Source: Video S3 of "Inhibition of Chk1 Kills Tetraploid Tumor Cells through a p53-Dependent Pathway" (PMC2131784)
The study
The authors compare diploid human colon cancer cell lines with tetraploid clones derived from them, which carry twice the chromosome content. They lower or block Chk1, a cell cycle checkpoint kinase, and examine cell division and cell fate.

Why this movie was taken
It is one of a series of example recordings of tetraploid RKO colon carcinoma cells transfected with a small interfering RNA against Chk1 and monitored 48 h later. The cells stably express histone H2B fused to GFP (green), which marks the chromosomes in living cells; there is no marker for the cell outline or the spindle. Single panel, 52 frames, taken on a laser-scanning confocal microscope at 37 °C with 5% CO2. No clock or scale bar is visible in the supplied frames, and the time between frames and the pixel size are not stated. Several cells are in view; the caption does not say which one is the example.

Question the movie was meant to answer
How do the chromosomes of tetraploid cells behave over time after Chk1 depletion, and what becomes of the cells?

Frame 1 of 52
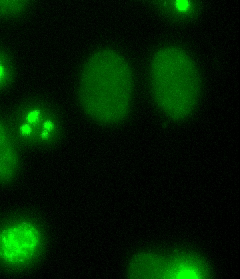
These are tetraploid RKO colon carcinoma cells, whose doubled chromosome set must be copied, condensed and shared accurately at each division. Chk1 normally restrains this cycle: from work in many cells, it responds to stalled or damaged replication by inhibiting Cdc25 phosphatases, which holds back Cdk1 and mitotic entry, and it also supports the spindle checkpoint. The siRNA should have depleted Chk1 by now, so the movie asks whether these cells can still divide, or whether they missegregate chromosomes or die.

H2B-GFP reports chromatin packing, and the population is already in mixed states. Two neighbouring cells are in interphase, their large, smooth oval nuclei holding dispersed, evenly labelled chromatin; without a membrane marker, they could also be one binucleate cell. A faint speck beside one may be a micronucleus left by an earlier faulty division. At the lower left, a cell has condensed its chromatin into bright, coarse threads within a rounded area, which fits prophase or prometaphase. Above it, another cell's chromatin has collapsed into four compact globules, most likely apoptotic fragmentation, although a multipolar division cannot be fully excluded from one frame. The dense masses at the field edges could be mitotic or pyknotic. Some death has therefore probably preceded filming, but its cause is not shown.

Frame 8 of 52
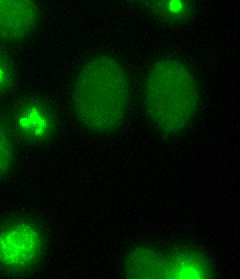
The cell with fragmented chromatin is drawing its pieces together. Its four dense globules close the gaps between them step by step until they touch in one irregular clump, without swelling or decondensing. An active multipolar anaphase should pull chromatin masses apart, so this inward movement weakens that reading. Most likely the dying cell is shrinking and packing its fragments together, although a failed multipolar division whose chromosome groups fall back together remains possible. H2B-GFP alone cannot separate these.

The cell with condensed threads stays in that state: its chromatin remains a coarse, rounded mesh, with no metaphase plate or separation. It may be a slow prophase or prometaphase, but without a time scale this is not evidence of arrest.

The two interphase nuclei keep their dispersed chromatin and shift only slightly, so neither is visibly entering mitosis. The faint speck now lies against the tip of its nucleus, so it could be a nuclear bleb rather than a separate micronucleus. The compact mass at the top edge stays dense, which favours pyknosis.

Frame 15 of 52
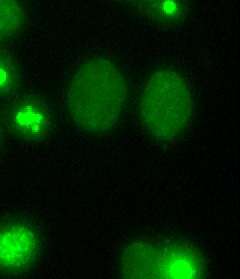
The cell with fragmented chromatin has slowed almost to a standstill. Its main pieces settle into one broad lump, while a lower fragment stays attached at the side. The chromatin neither aligns into a plate, separates into daughter sets nor decondenses, so the cell is not completing a recognisable division. This fits chromatin compacted in a dying cell better than a productive multipolar mitosis, although a stalled, failed mitosis that precedes death would look similar.

The cell with coarse threads still holds them in a rounded mesh. It has made no visible progress toward metaphase, but its time in this state cannot be measured. The dense, rounded masses at the top, left and bottom edges also persist without dividing, which favours pyknosis.

The two large nuclei remain in interphase. The faint speck again sits just off the nuclear tip, so the micronucleus reading regains weight, although a thin bleb remains possible.

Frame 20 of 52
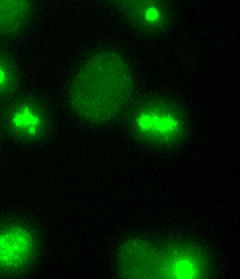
The right-hand of the two interphase cells enters mitosis and builds a metaphase plate. Its even chromatin first becomes granular, then condenses into threads as in prophase. The nuclear outline is then lost and the chromosomes lie in two separate groups, which merge into a ragged band and finally a compact bar. Because the groups come together rather than part, this is congression, not anaphase, presumably driven by spindle microtubules and kinetochore motors. So this cell, if Chk1 is depleted in it, can still condense and largely align its chromosomes. A faint speck beside the plate could be an unaligned chromosome or the earlier micronucleus.

Its neighbour stays in interphase, which argues against one binucleate cell, since nuclei sharing cytoplasm usually enter mitosis together.

This gives an internal clock: the thread-filled cell has kept its mesh for far longer than its neighbour took to reach metaphase, so my earlier caution can be relaxed; it is probably delayed, arrested or dying. The clumped cell remains stalled.

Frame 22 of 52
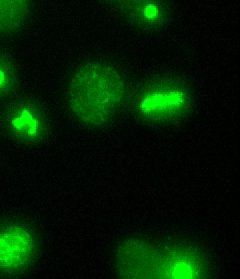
The second interphase cell now appears to be entering mitosis, as its chromatin goes from even to granular with short bright threads while the nucleus becomes smaller and rounder. This fits early prophase, when rising Cdk1 activity and condensin begin packing the replicated chromosomes. The change is clearest in the last frame, so commitment is likely but not yet certain. Entering a few frames after its neighbour, it could be that cell's sister. The lag still favours two separate cells, although the close timing makes that argument less strong than I put it.

The neighbour refines its metaphase plate into a straighter, tighter bar. The faint speck beside it drops from view for a frame, then shows again weakly on the same flank of the plate. Chromatin that stays outside the plate while the rest aligns fits the earlier micronucleus better than a late chromosome, which should have joined the bar, though the plate's glow makes it hard to follow. The plate tilts one way and then the other, probably because the spindle is rocking, and its chromosomes have not separated.

The clumped cell only reshapes slightly, and the thread-filled cell remains unchanged.

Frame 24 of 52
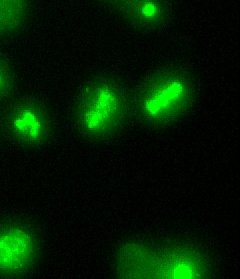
The second cell has now committed to mitosis and is gathering its chromosomes, which settles the doubt I left at the last note. Its granular nucleus loses its rounded outline within one frame, and the condensed chromosomes lie in two bands around a clear zone; by the next frame they have drawn into one ragged, tilted bar. This repeats its neighbour's sequence. The clear zone is probably where the spindle forms, since in other human cells early prometaphase chromosomes often ring the young spindle, and one optical section through a ring would show two bands. A faint speck lies well off the bar, perhaps an unaligned chromosome or a micronucleus.

The neighbour keeps a compact plate that swings to a steeper angle, so its spindle is probably rotating. Its sister chromatids have not visibly separated; it may still be waiting for the spindle checkpoint to be satisfied, but this is too short to call a delay.

The clumped and thread-filled cells make no progress.

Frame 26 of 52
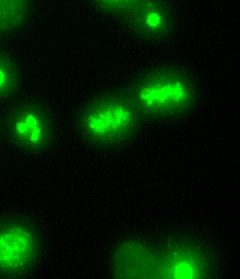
The second cell completes its metaphase plate, then both dividing cells seem to lose some of the plate's order. Its ragged band tightens within one frame into a straight bar like its neighbour's, so this cell too can attach and align most of its chromosomes. One frame later both plates are rougher: the second cell's broadens and loosens, and the neighbour's sprouts short projections from its edges. No paired chromatid sets move apart, so this is not clear anaphase.

Some chromosomes may be slipping from alignment; in other human cells, Chk1 loss weakens Aurora B and spindle checkpoint signalling and promotes misalignment. But both plates also swing together, and a tilted plate or slight focus change would roughen both at once, so a single frame cannot establish loss of alignment. The second cell's faint speck dims and then disappears, having joined the chromosomes or left focus.

The clumped cell and the thread-filled cell remain stalled.

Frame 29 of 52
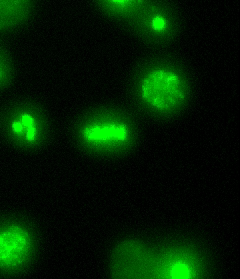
The right-hand cell has probably tipped its whole spindle toward the viewer, so its metaphase plate is now seen face-on. The bar broadens into a dimmer band, then within one frame becomes a round, granular disc nearly as wide as the bar was long. A rotating plate would do this, spreading much the same H2B-GFP over a larger area of the optical section. Chromosome scattering, or decondensation as the cell slips out of mitosis, is less likely given the matching width and sharp edge, but a return to a bar would be the real test. No anaphase is visible.

The second cell tightens its plate again into a straight, compact bar, so the roughness I noted at frame 26 was transient and probably came from tilt rather than lost alignment.

The thread-filled cell superficially resembles this disc, but it does not behave like a living plate. Its bright patches and dark gaps have kept nearly the same arrangement since early in the recording, without turning, whereas both living plates rock from frame to frame and their surface detail keeps changing. Chromatin this immobile fits a dead or dying cell better than an active mitotic arrest. The clumped cell remains stalled.

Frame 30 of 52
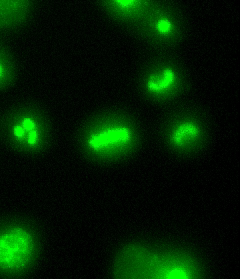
The right-hand cell has gone through anaphase and divided its chromosomes into two sets. Where the face-on disc lay one frame ago, two compact, curved chromatin masses now stand farther apart than the plate was wide. Each is concave on its outer side, as in late anaphase or early telophase, when chromatin curves around its spindle pole. The disc was therefore a metaphase plate, not scattered or decondensing chromatin, and the spindle must have swung back toward the image plane before or during separation.

Such a split normally requires APC/C to trigger securin destruction, freeing separase to cut cohesin. If Chk1 is depleted here, this tetraploid cell still made a bipolar anaphase, with no chromatin bridge visible in this section. A faint speck does lie apart from both sets, on the flank of the upper one. It could be a small chromosome or fragment left outside, or the micronucleus this cell carried into mitosis. The lower set is dimmer, probably from focus, so equal sharing is unproven, and cytokinesis cannot be seen.

The second cell holds its tilted metaphase plate. The thread-filled and clumped cells remain stalled.

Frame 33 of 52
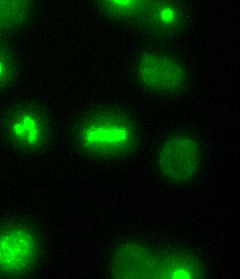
The right-hand cell's two chromosome sets leave mitosis and rebuild interphase nuclei. They are still compact one frame after anaphase. By the next frame they have become broad, dim and nearly even, as H2B-GFP spreads with the loosening chromatin. From other work, falling Cdk1 activity and phosphatases drive this step as the nuclear envelope reforms and imports protein. The two nuclei are similar in size and move farther apart, as daughters do when they respread after dividing, although cytokinesis itself remains unseen.

The lower nucleus is smoothly oval. The upper one is notched and two-lobed, probably because its curved chromatin was enclosed in that shape. No bridge is visible, but the faint speck stays beside the upper daughter as its chromatin loosens, then almost merges with the nuclear edge. It is probably a micronucleus. So, if Chk1 is depleted here, this tetraploid cell still completed a bipolar division, though perhaps with a little chromatin left out.

The second cell keeps a straight metaphase plate that swings toward level. Its wait is not yet longer than its neighbour's, so this is no delay. The thread-filled cell remains unchanged while its neighbour has gone through a whole mitosis, which strengthens the case for arrest or death. The clumped cell stays stalled.

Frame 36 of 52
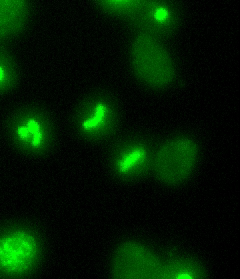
The second cell has now gone through anaphase as well, splitting its chromosomes into two sets. Its plate stays intact, tilting only a little, until one frame ago; now two short, nearly parallel chromatin masses lie farther apart than the plate was long, so separation was finished within one frame interval. The sets are turned about 30 degrees from the last plate, so the spindle rotated as the chromosomes parted. The upper set bulges toward its sister while its ends curve toward the pole, as its neighbour's sets did, and the lower one is straighter. I see no lagging chromosome or bridge in this section, though equal sharing remains untested. It spent about as many frames aligned as its neighbour, 11 against 10, so no unusual delay or premature exit stands out.

The first cell's daughters keep expanding as interphase nuclei. The upper one loses its notch and becomes oval, so its lobes were probably a passing result of how the nucleus reformed. The faint speck seen beside it since anaphase stands clear of the nucleus again, which strengthens the micronucleus reading.

The thread-filled and clumped cells remain stalled while two neighbours have separated their chromosomes.

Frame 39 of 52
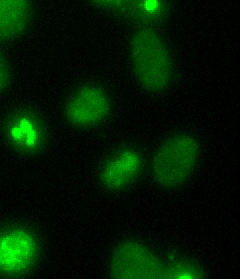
The second cell now exits mitosis, rebuilding interphase chromatin in both daughters. Its chromosome sets first bend into compact arcs, each hollow on the side away from its sister, probably where chromatin wraps around a spindle pole. Within one more frame both are broader and dimmer as H2B-GFP spreads with the loosening chromatin. The upper set passes from a horseshoe to a filled, rounded nucleus, while the lower stays narrower and denser, either lagging slightly or tilted in the section. The daughters also move apart, as respreading cells do, though cytokinesis is unseen.

A faint speck lies between them in the last two frames, about as bright as the one beside the first cell's upper daughter. It is probably a chromatin fragment or chromosome left behind as the sets parted. This cell also had a speck off its plate early in mitosis, so a chromosome that never aligned well is possible, but the two cannot be linked. The first cell's speck persists and keeps its place, so both divisions may have left a little chromatin outside the nuclei.

The clumped and thread-filled cells remain stalled.

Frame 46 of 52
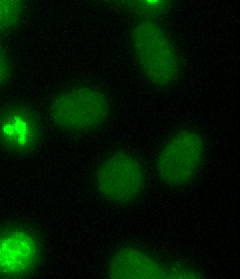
The second cell has finished rebuilding its daughters, so both tetraploid cells that divided here now have two interphase nuclei each. Its upper daughter opens its chromatin first, filling out into a smooth oval, while the lower keeps a dense bar for about two more frames before becoming round and equally dim. The delay I saw therefore ended in full decondensation. H2B-GFP spreads fast at first, then changes little, as expected when the reformed envelope imports protein and the nucleus swells into G1.

The faint speck between these daughters stands clear of both at first, then stays near the upper one as that nucleus grows toward it. It weakens but remains distinct from the background, so a tiny micronucleus loosening its chromatin is likely. The speck beside the first cell's upper daughter still follows that nucleus, which supports a micronucleus there too.

No daughter nucleus condenses or fragments, so if Chk1 is depleted in them, they have survived mitosis so far. The clumped and thread-filled cells remain stalled.

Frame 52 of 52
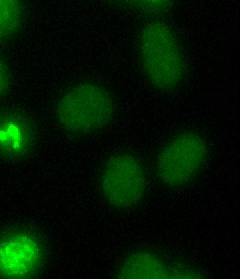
The four daughter nuclei have settled into interphase, and little else changes before the recording ends. Their H2B-GFP stays dim and even, and they only drift and round slightly, so nuclear rebuilding is essentially complete. Sister nuclei carry H2B-GFP signals within about 15% of each other in this section, which argues against a grossly unequal split but could not reveal one lost chromosome. None condenses or fragments, but this follow-up is too short to exclude later arrest or death, including from chromosome imbalance.

The speck beside the first cell's upper daughter becomes hard to separate from the nuclear edge, while the one near the second cell's upper daughter shows clearly again before coming to lie at that nucleus's margin. Micronuclei remain probable in both, not proven.

The clumped cell keeps its compact lobes while drifting toward the field edge, and the thread-filled cell still holds the same fixed pattern, so both are more likely dead than held in an active mitosis. Outcomes therefore differ from two bipolar mitoses to inert condensed chromatin. If Chk1 is depleted in the dividing cells, its loss does not prevent every tetraploid division. Without a depletion readout or control here, neither outcome can be attributed to Chk1.

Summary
Tetraploid cells must condense, align and share a doubled chromosome set, while Chk1 normally restrains mitotic entry and supports the spindle checkpoint. H2B-GFP reports the chromosome side of this system; no real times are available. The first of two neighbouring interphase cells condensed its chromatin after frame 15, gathered its chromosomes onto a metaphase plate by frame 20, tipped that plate face-on at frame 29 and separated two sets at frame 30. By frame 33 its daughters had rebuilt nuclei. The second cell began condensing around frame 22, aligned by frame 25, separated its sets at frame 36 and had two decondensed nuclei by frame 46. From loss of the nuclear outline to anaphase took 12 and 13 frames. These steps fit chromosome capture by a bipolar spindle, then cohesin cleavage and falling Cdk1 activity, though none of these molecules was imaged. All four daughters stayed intact to frame 52, but each division left a faint chromatin speck outside the nuclei. Two other cells never visibly divided: one kept a fixed pattern of threads throughout, and one kept its chromatin in dense lumps.

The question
The movie answers partly. Two cells aligned their chromosomes (frames 20 and 25), divided them into two sets (30 and 36) and formed four interphase nuclei (52). If Chk1 was depleted in them, its loss does not prevent every tetraploid cell from completing a bipolar chromosome division. In a companion recording captioned as delayed mitosis after Chk1 depletion, the same steps took about 42 frames, so these two divisions look undelayed if the frame intervals match, which is not stated. Two neighbours, already abnormal at frame 1, kept condensed chromatin to frame 52 and were probably dead or dying. Their route into that state was not filmed. No dividing cell was seen to die. Untreated tetraploid cells also fail some divisions, according to captions of companion recordings. Without a matched control, a depletion readout or longer follow-up, the movie cannot attribute either fate to Chk1, establish a mitotic delay or prove equal chromosome sharing.

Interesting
1. The clumped cell's four globules (frame 1) drew together by frame 8 and later formed a three-armed mass (frames 29, 36 and 52). Dying chromatin is favoured, because the mass then stayed compact and never separated. A stalled multipolar spindle, as extra centrosomes can produce, could also leave arms meeting at a centre; confidence in that is low. Tubulin and centrin markers, with a caspase reporter, would separate these.

2. The first cell's plate faced the viewer at frame 29, one frame before its sets separated within the image plane, and the second cell's axis turned about 30 degrees between plate and separated sets (frames 35 to 36). Both spindles therefore probably reoriented just before or during anaphase, perhaps through weak cortical anchoring. The turning is likely; a link to ploidy or Chk1 is a guess. Three-dimensional spindle imaging in diploid and tetraploid cells, with and without Chk1 siRNA, would test it.

3. Both divisions left a faint speck beside a daughter nucleus, from frame 30 in the first cell and frame 38 in the second. The first mother already had a speck from frame 1, so hers may be an inherited micronucleus. The second mother had none before mitosis but showed one off her plate at frame 24, so a poorly aligned chromosome is possible. In other human cells, Chk1 depletion increases misaligned and lagging chromosomes (PMC13405366), but no link is shown here. Confidence in micronuclei is moderate. Z-stacks with lamin and centromere markers would test this.

